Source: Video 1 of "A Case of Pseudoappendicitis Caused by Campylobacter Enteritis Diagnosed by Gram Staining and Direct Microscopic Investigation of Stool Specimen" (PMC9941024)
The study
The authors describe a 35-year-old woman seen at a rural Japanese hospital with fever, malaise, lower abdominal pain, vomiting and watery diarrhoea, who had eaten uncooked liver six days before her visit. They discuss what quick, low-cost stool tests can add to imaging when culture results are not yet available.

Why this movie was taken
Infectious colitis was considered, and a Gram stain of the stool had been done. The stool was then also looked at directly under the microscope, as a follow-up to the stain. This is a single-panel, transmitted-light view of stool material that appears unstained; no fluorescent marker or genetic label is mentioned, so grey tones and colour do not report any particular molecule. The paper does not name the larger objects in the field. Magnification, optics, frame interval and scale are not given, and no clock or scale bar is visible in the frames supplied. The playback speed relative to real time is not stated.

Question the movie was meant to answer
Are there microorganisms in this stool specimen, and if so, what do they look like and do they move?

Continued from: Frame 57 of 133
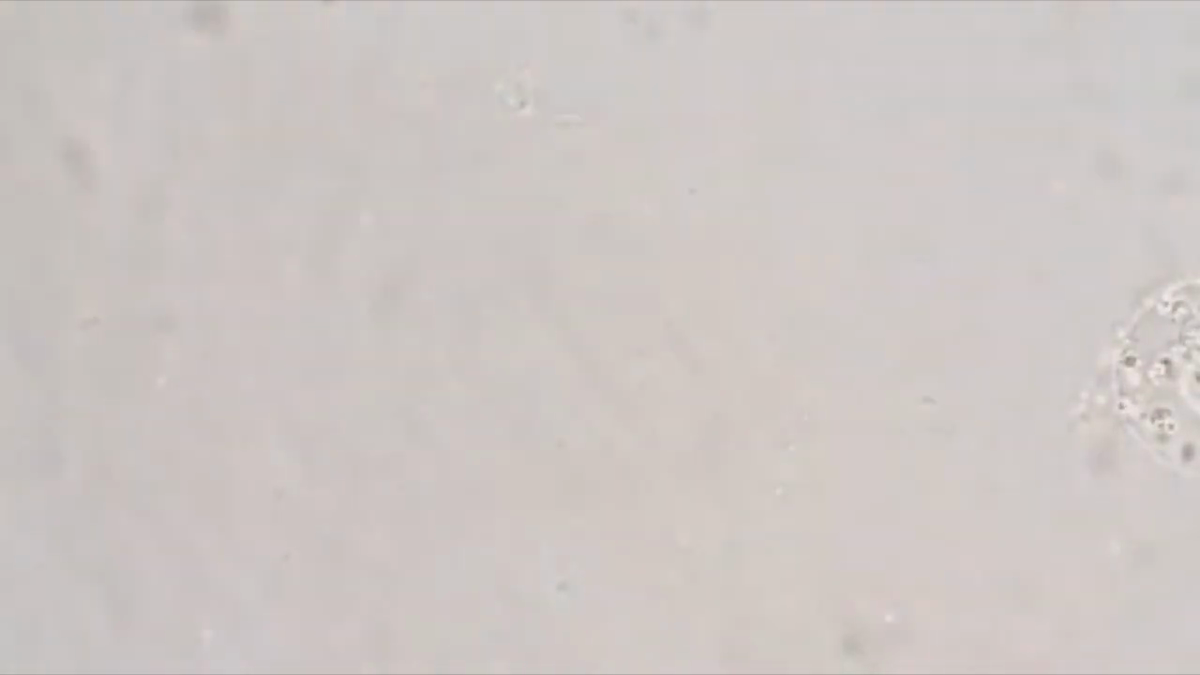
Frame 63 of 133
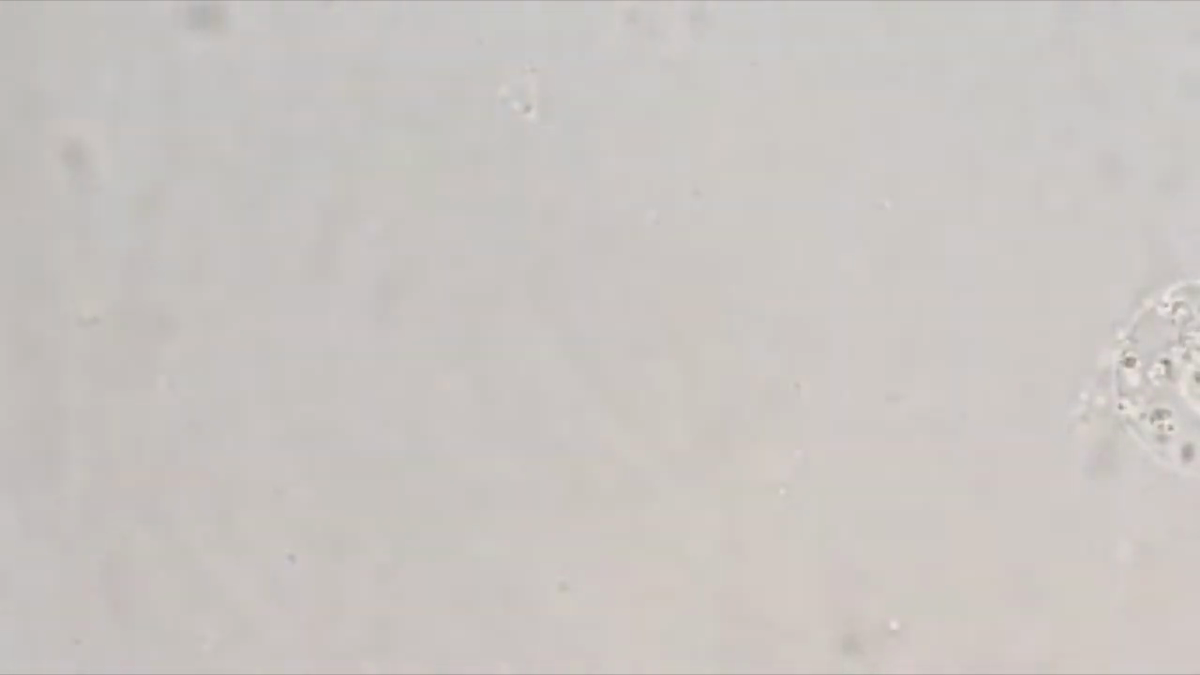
The rod that has been leaving the large granular body makes further headway, the best case so far for a weakly swimming bacterium. It advances about two more body lengths in nearly the same direction, in uneven steps with a brief pause but no reversal, and keeps its long axis close to its path. The small pale body and several specks drift slightly the other way, so uniform flow cannot carry it. A biased run this long makes Brownian motion less likely, though flow differing with depth remains possible. There is no darting or corkscrewing, and neither flagella nor a curve or spiral can be resolved.

The thin streak beside the pale body moves closer to it and shortens, then fades at the last step, so it may have touched, tilted or lost focus. In open fluid, the dark rod that had disappeared becomes visible again, now more than one body length farther on in the direction it was already taking, against the drift of nearby specks. It was hidden for a few frames rather than gone, and it is a second candidate for weak swimming.

The large body's edge and granules stay put, again without crawling.

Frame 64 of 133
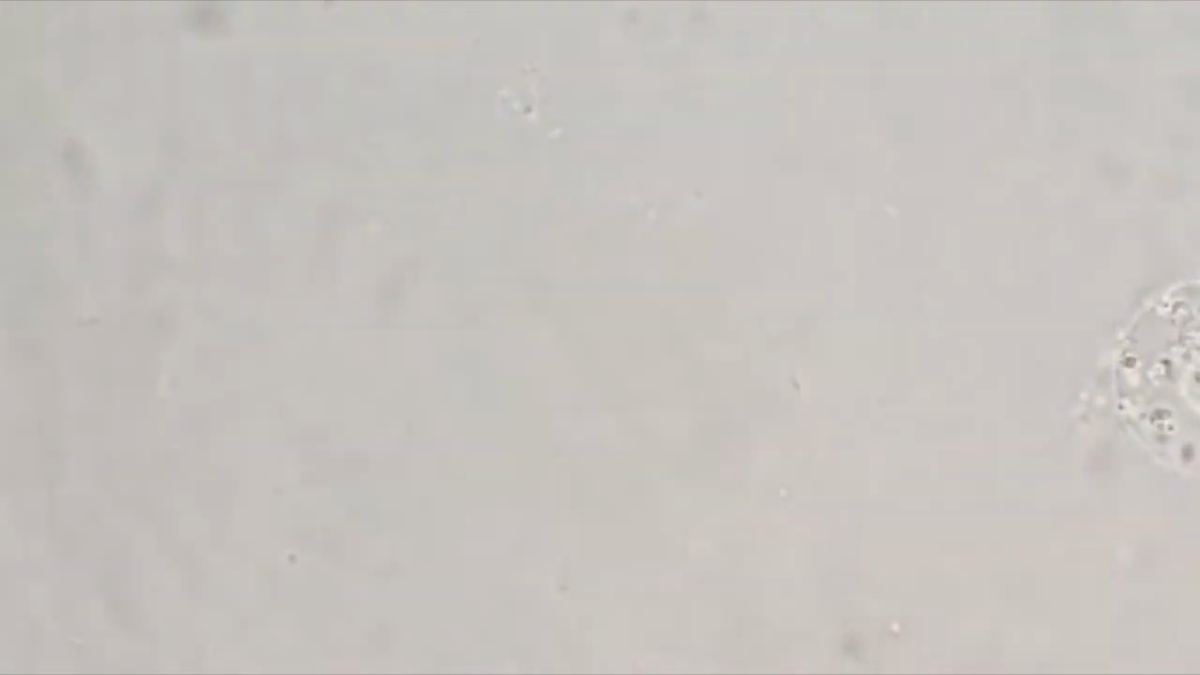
The rod beside the small pale body becomes visible again and lies clear of that body, so the two have not fused. It sits about two of its own lengths away as a short, bright, oblique rod, close to where the thin streak lay just before it faded. The streak and this rod are therefore probably the same bacterium, which tilted or briefly left the focal plane; no sudden flagellar push is needed. Any contact with the pale body was loose, if it happened at all. The pale body and nearby specks shift only slightly.

In open fluid, a dark dot lengthens into an oblique rod almost in place, probably by tilting into the focal plane. A slight bend is suggested, but compression makes it unsafe to call a spiral.

The large granular body keeps its edge and granules in place, still without crawling.

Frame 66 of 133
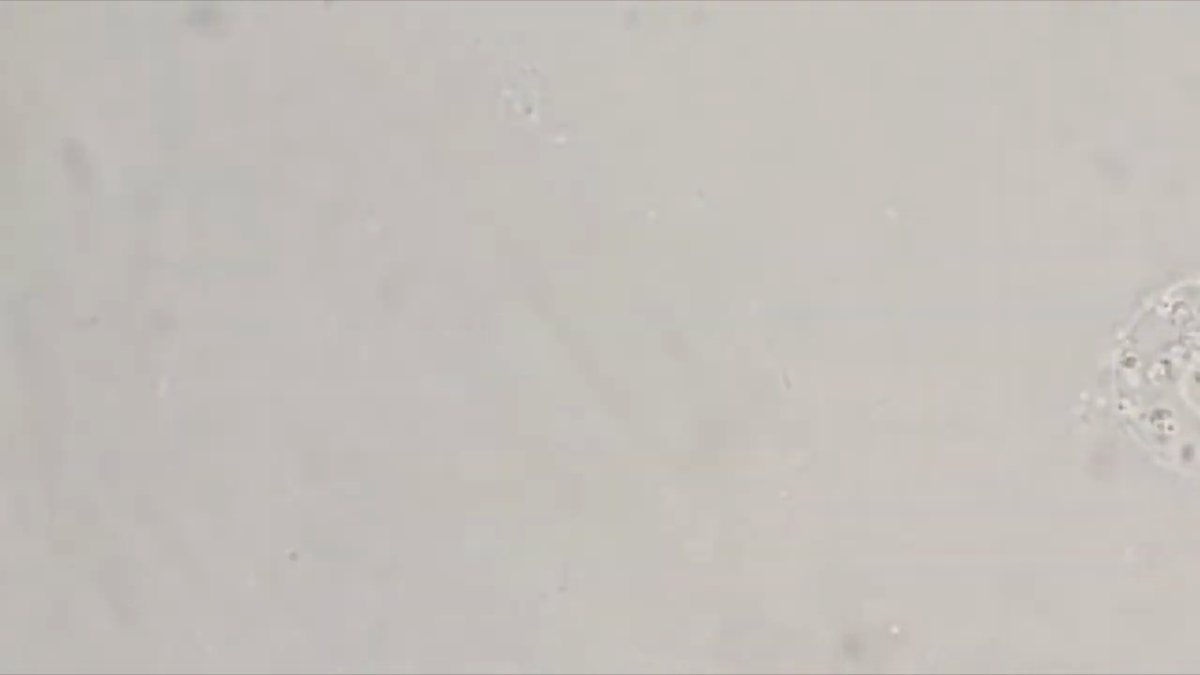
The slender bodies, probably bacteria, move only in short, uneven steps over these frames. The bright rod just outside the small pale body shifts a little farther away, by less than its own length, as it swings from oblique to nearly level. It then stays put and looks more compact, while the pale body hardly moves. Brownian translation and rotation explain these steps well enough.

In the open fluid toward the large granular body, the dark oblique rod first stays nearly still, then shifts by roughly half its length, still away from where it started, and becomes thinner and fainter. Weak swimming remains possible, but so does jostling combined with tilting or loss of focus. The rod that has been leaving the large body is now only a faint trace a little farther along its straight path. A level dark rod on the far side of the field stays in place, which argues against strong flow. No curve or spiral is resolved.

The large body's edge and granules hold still, with no crawling.

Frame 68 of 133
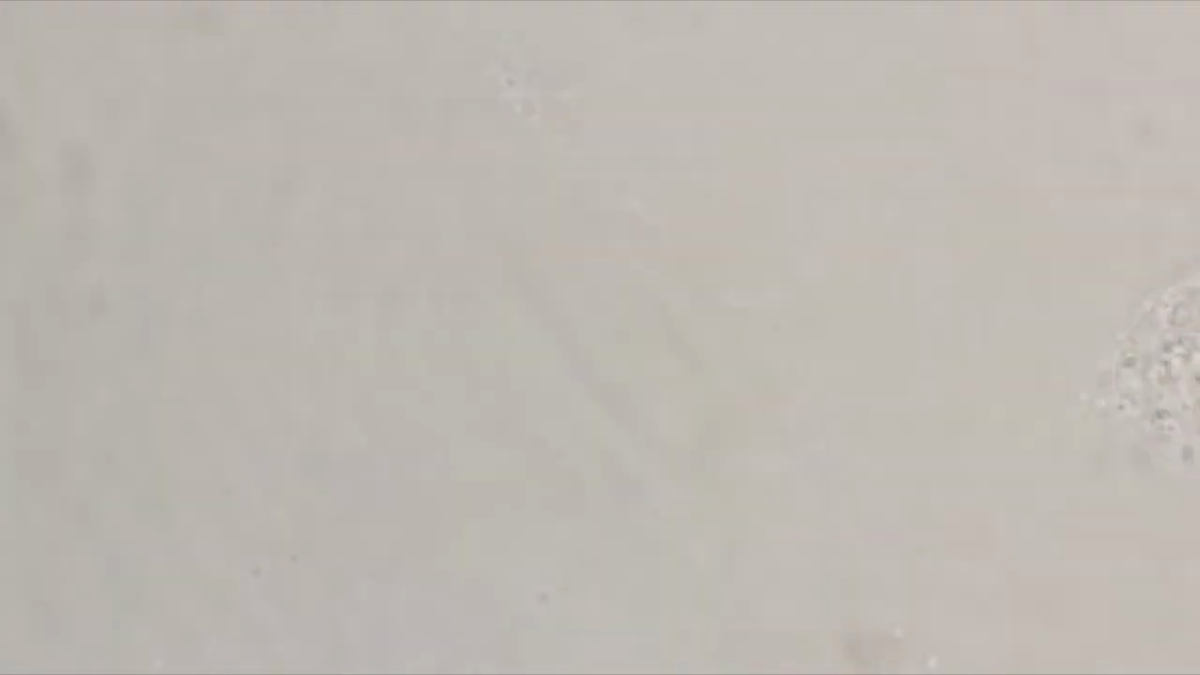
The focal plane has probably moved to a different depth in the stool film, so most of this change reflects which bodies are in focus rather than what they are doing. The large granular body loses its crisp rim and its granules soften, but the recognisable ones keep their arrangement. That argues against rupture or crawling and shows no cytoplasmic streaming.

The probable bacteria fade together: the bright rod outside the small pale body, the dark oblique rod in open fluid and the level rod on the far side all become faint or unrecognisable, with no path leading away. Shared fading points to focus, perhaps with compression, not escape by swimming. Other small dark bodies now appear, probably lying at this new depth.

One faint speck far from both larger bodies shifts by about its own length, then stays put and darkens, while a dark neighbour holds still. Brownian jostling could do this; no swimming run or spiral is visible.

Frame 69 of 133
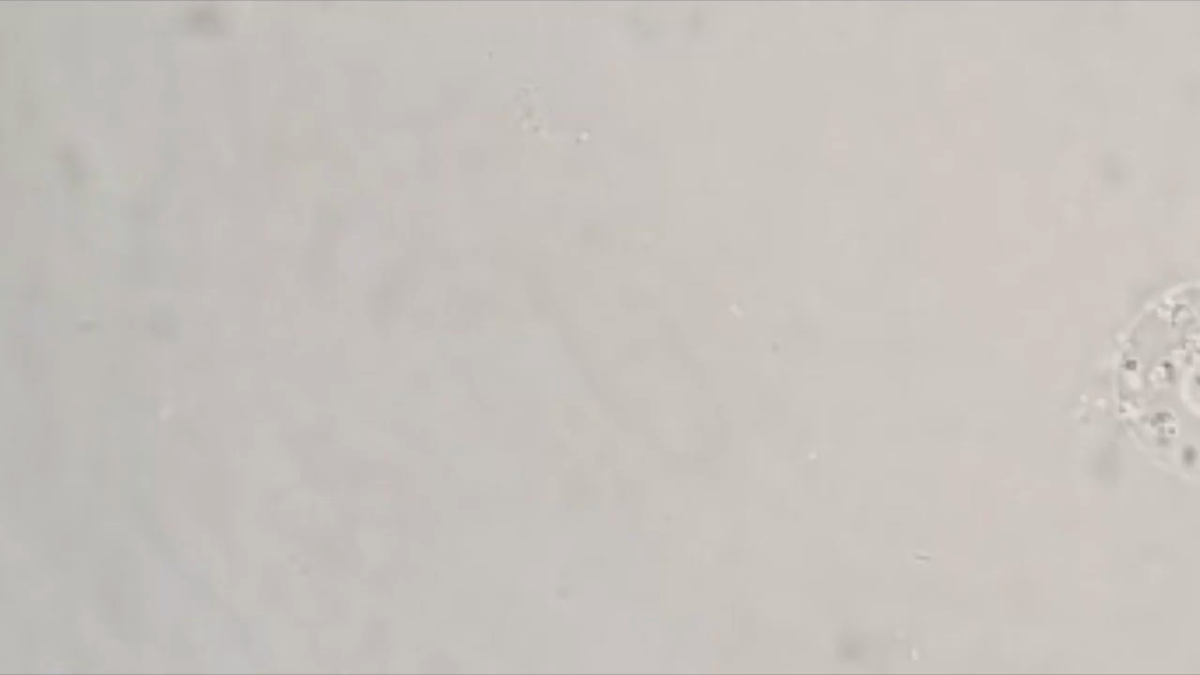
The stool film comes back into focus, and the probable bacteria reappear with it, which supports loss of focus rather than escape by swimming as the reason they vanished. A compact bright body again lies just outside the small pale body, and a short, level rod is again distinct on the far side of the field. Other small bodies, bright and dark, sharpen in the open fluid, while the dark specks seen one step ago fade almost in place, as expected if they lie at another depth. No cell can be tracked reliably across the refocus, so this step says nothing about swimming, and no spiral is resolved.

The large granular body regains a thin, smooth, continuous rim with discrete granules inside, so its membrane is probably intact. A pale curved outline within it, cut off by the field edge, could be a vacuole or part of a nucleus. The body has not moved, and it shows no pseudopod.

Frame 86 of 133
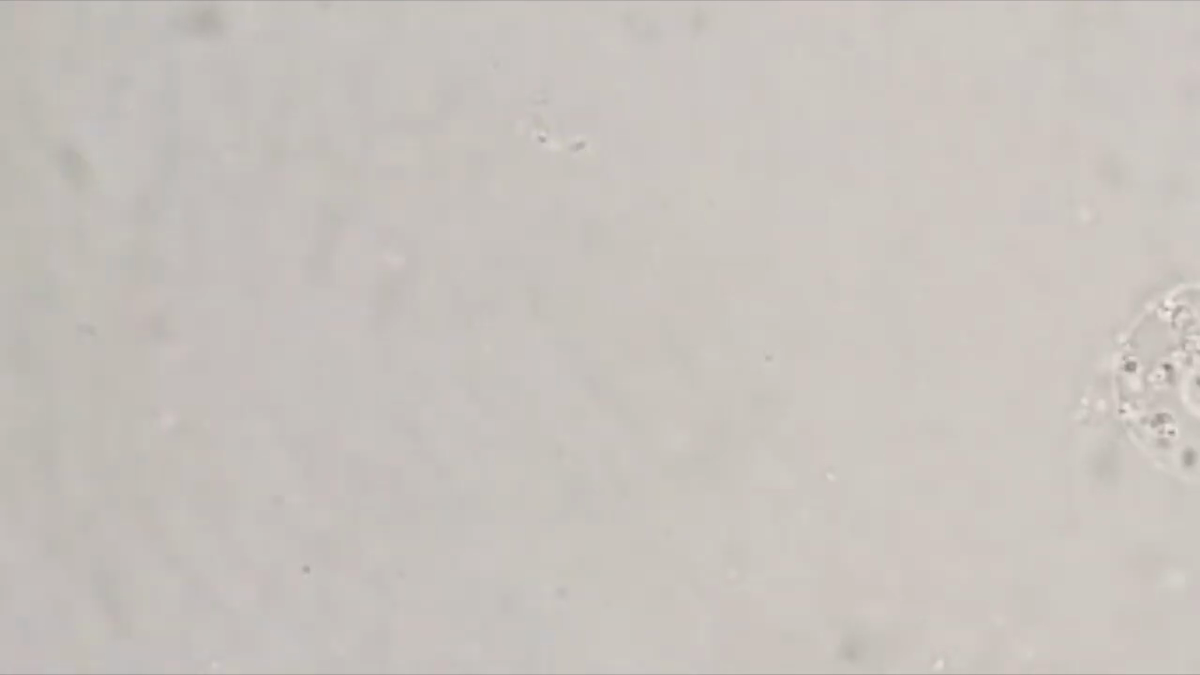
One rod, probably a bacterium, outruns a slow drift of the stool fluid. Below the middle of the open fluid, a dark, nearly level rod travels toward the large granular body's side by about five of its own lengths. It pales partway, as a rod changing depth would, and carries on as a pale, more oblique streak, with its long axis staying near its path. Specks and an upright bright rod nearby creep the same way by only about a third as far, and bodies on the far side barely move. Weak swimming with the flow fits this, but a faster layer of fluid at another depth could also carry the rod, since it runs with the drift.

The bright cell beside the small pale body turns dark almost at once and stays within about its own length, ending as an oblique rod. This probably reflects a change of depth and tilting. The pale body now resolves partly into separate dots, so it may be a loose clump of bacteria or debris rather than one cell. No spiral is resolved.

The large body keeps its rim and granules in place, with no crawling.

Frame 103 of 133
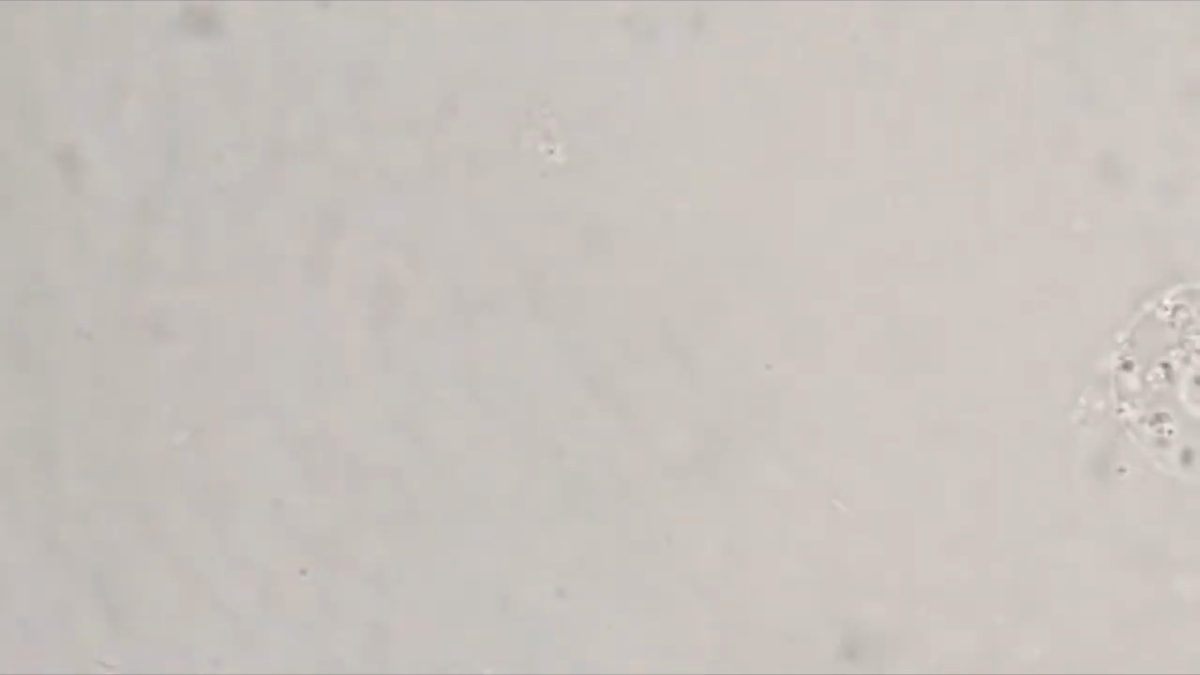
Fluid drift still carries many of the probable bacteria, but one small dark body may be propelling itself. It comes into view late beside the rim of the large granular body, then moves steadily away by about three of its own widths in a few frames. It travels faster than the nearby specks and in a different direction, which fits weak swimming. Flow that differs with depth remains possible, and the track is short.

In the open fluid, a compact bright body creeps a few lengths and becomes a slim oblique streak, probably a drifting rod tilting side-on. Neighbours drift roughly the same way, while dark specks on the far side hardly move.

The dark rod beside the small pale body closes in until it cannot be told apart from it, and the dots there regroup from a level row into an upright one. This supports a loose clump, perhaps of bacteria in mucus, although attachment is unproven. No spiral is resolved. The large body keeps its rim and granules, still without crawling.

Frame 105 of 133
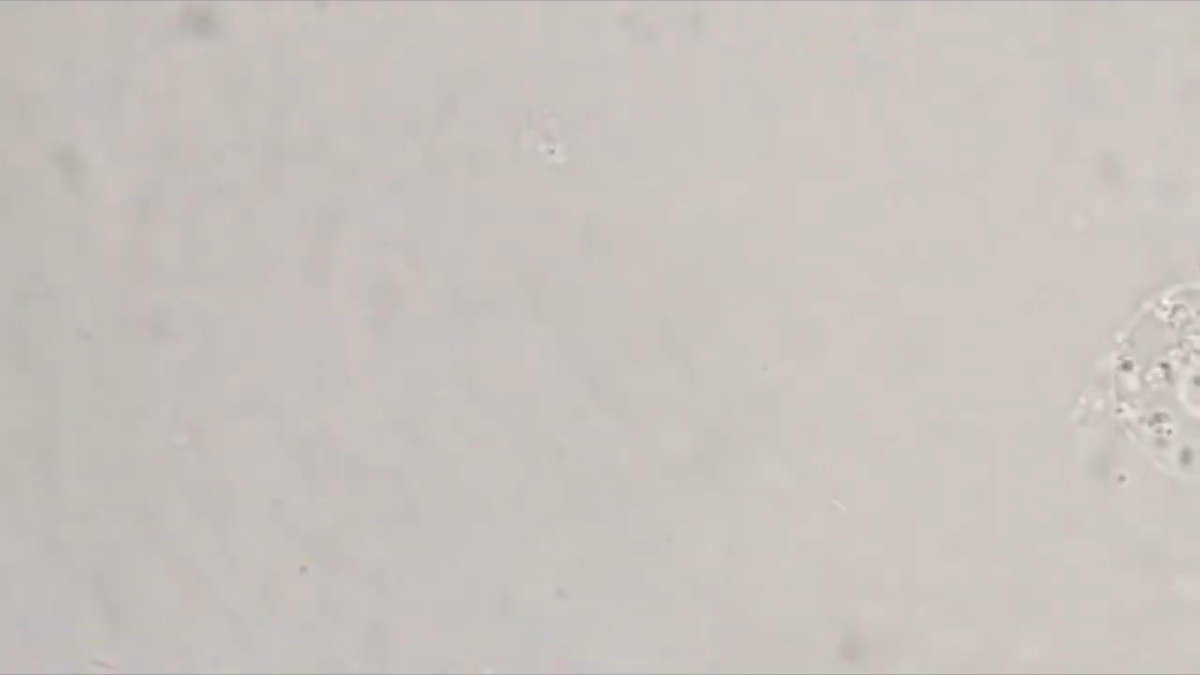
The small dark body that came off the rim of the large granular body moves on by only about its own width, nearly all in the first step, then almost stops. It keeps heading away from the rim while nearby specks and the slim oblique streak in open fluid barely shift, so uniform drift cannot explain it. Weak swimming therefore stays possible, but the slowing fits Brownian jostling about as well, and its dot-like shape gives no sign of flagellar action.

On the far side of the field, a small dark body stays in place and keeps a kinked or two-lobed outline through all three frames. It could be a curved bacterium, two short cells end to end, or debris. A curved form would fit Campylobacter, but this image is too coarse to call it a spiral, and it is not swimming.

The dots in the loose clump and the large body's rim and granules hold their arrangement, with no crawling.

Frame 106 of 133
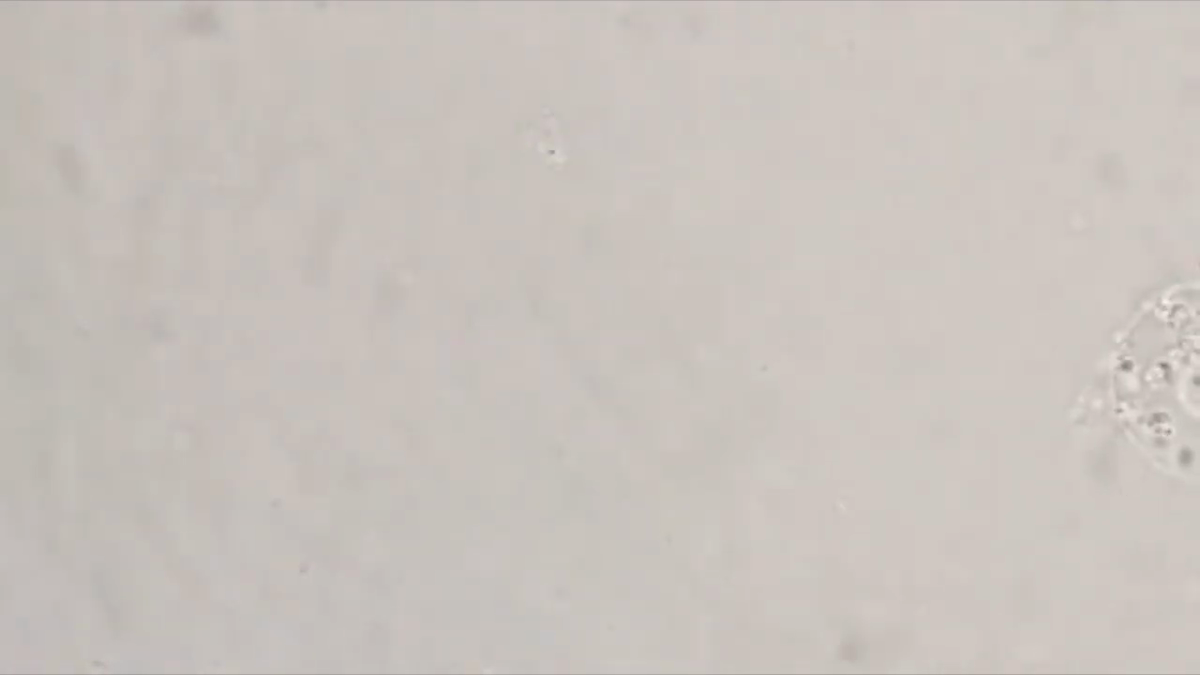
The stool film shows no swimming in this single step; several probable bacteria simply become harder to see. The small dark body that left the rim of the large granular body is gone, with no path leading away, and the kinked body on the far side fades almost completely. They may have sunk out of focus, but the background texture is redrawn across the whole field at once, so compression probably contributes. The last note's slowing and steady kinked outline are therefore weaker evidence than they seemed, since compression can hold a faint image in place.

The slim streak in open fluid shortens to a compact spot almost in place, and a dark dot on the far side lengthens slightly. Brownian tilting of rods could do both, though one redrawn frame cannot prove it.

The loose clump stays put, and the large body keeps its rim and granules, so no shift of the whole film or marked refocus explains the losses.

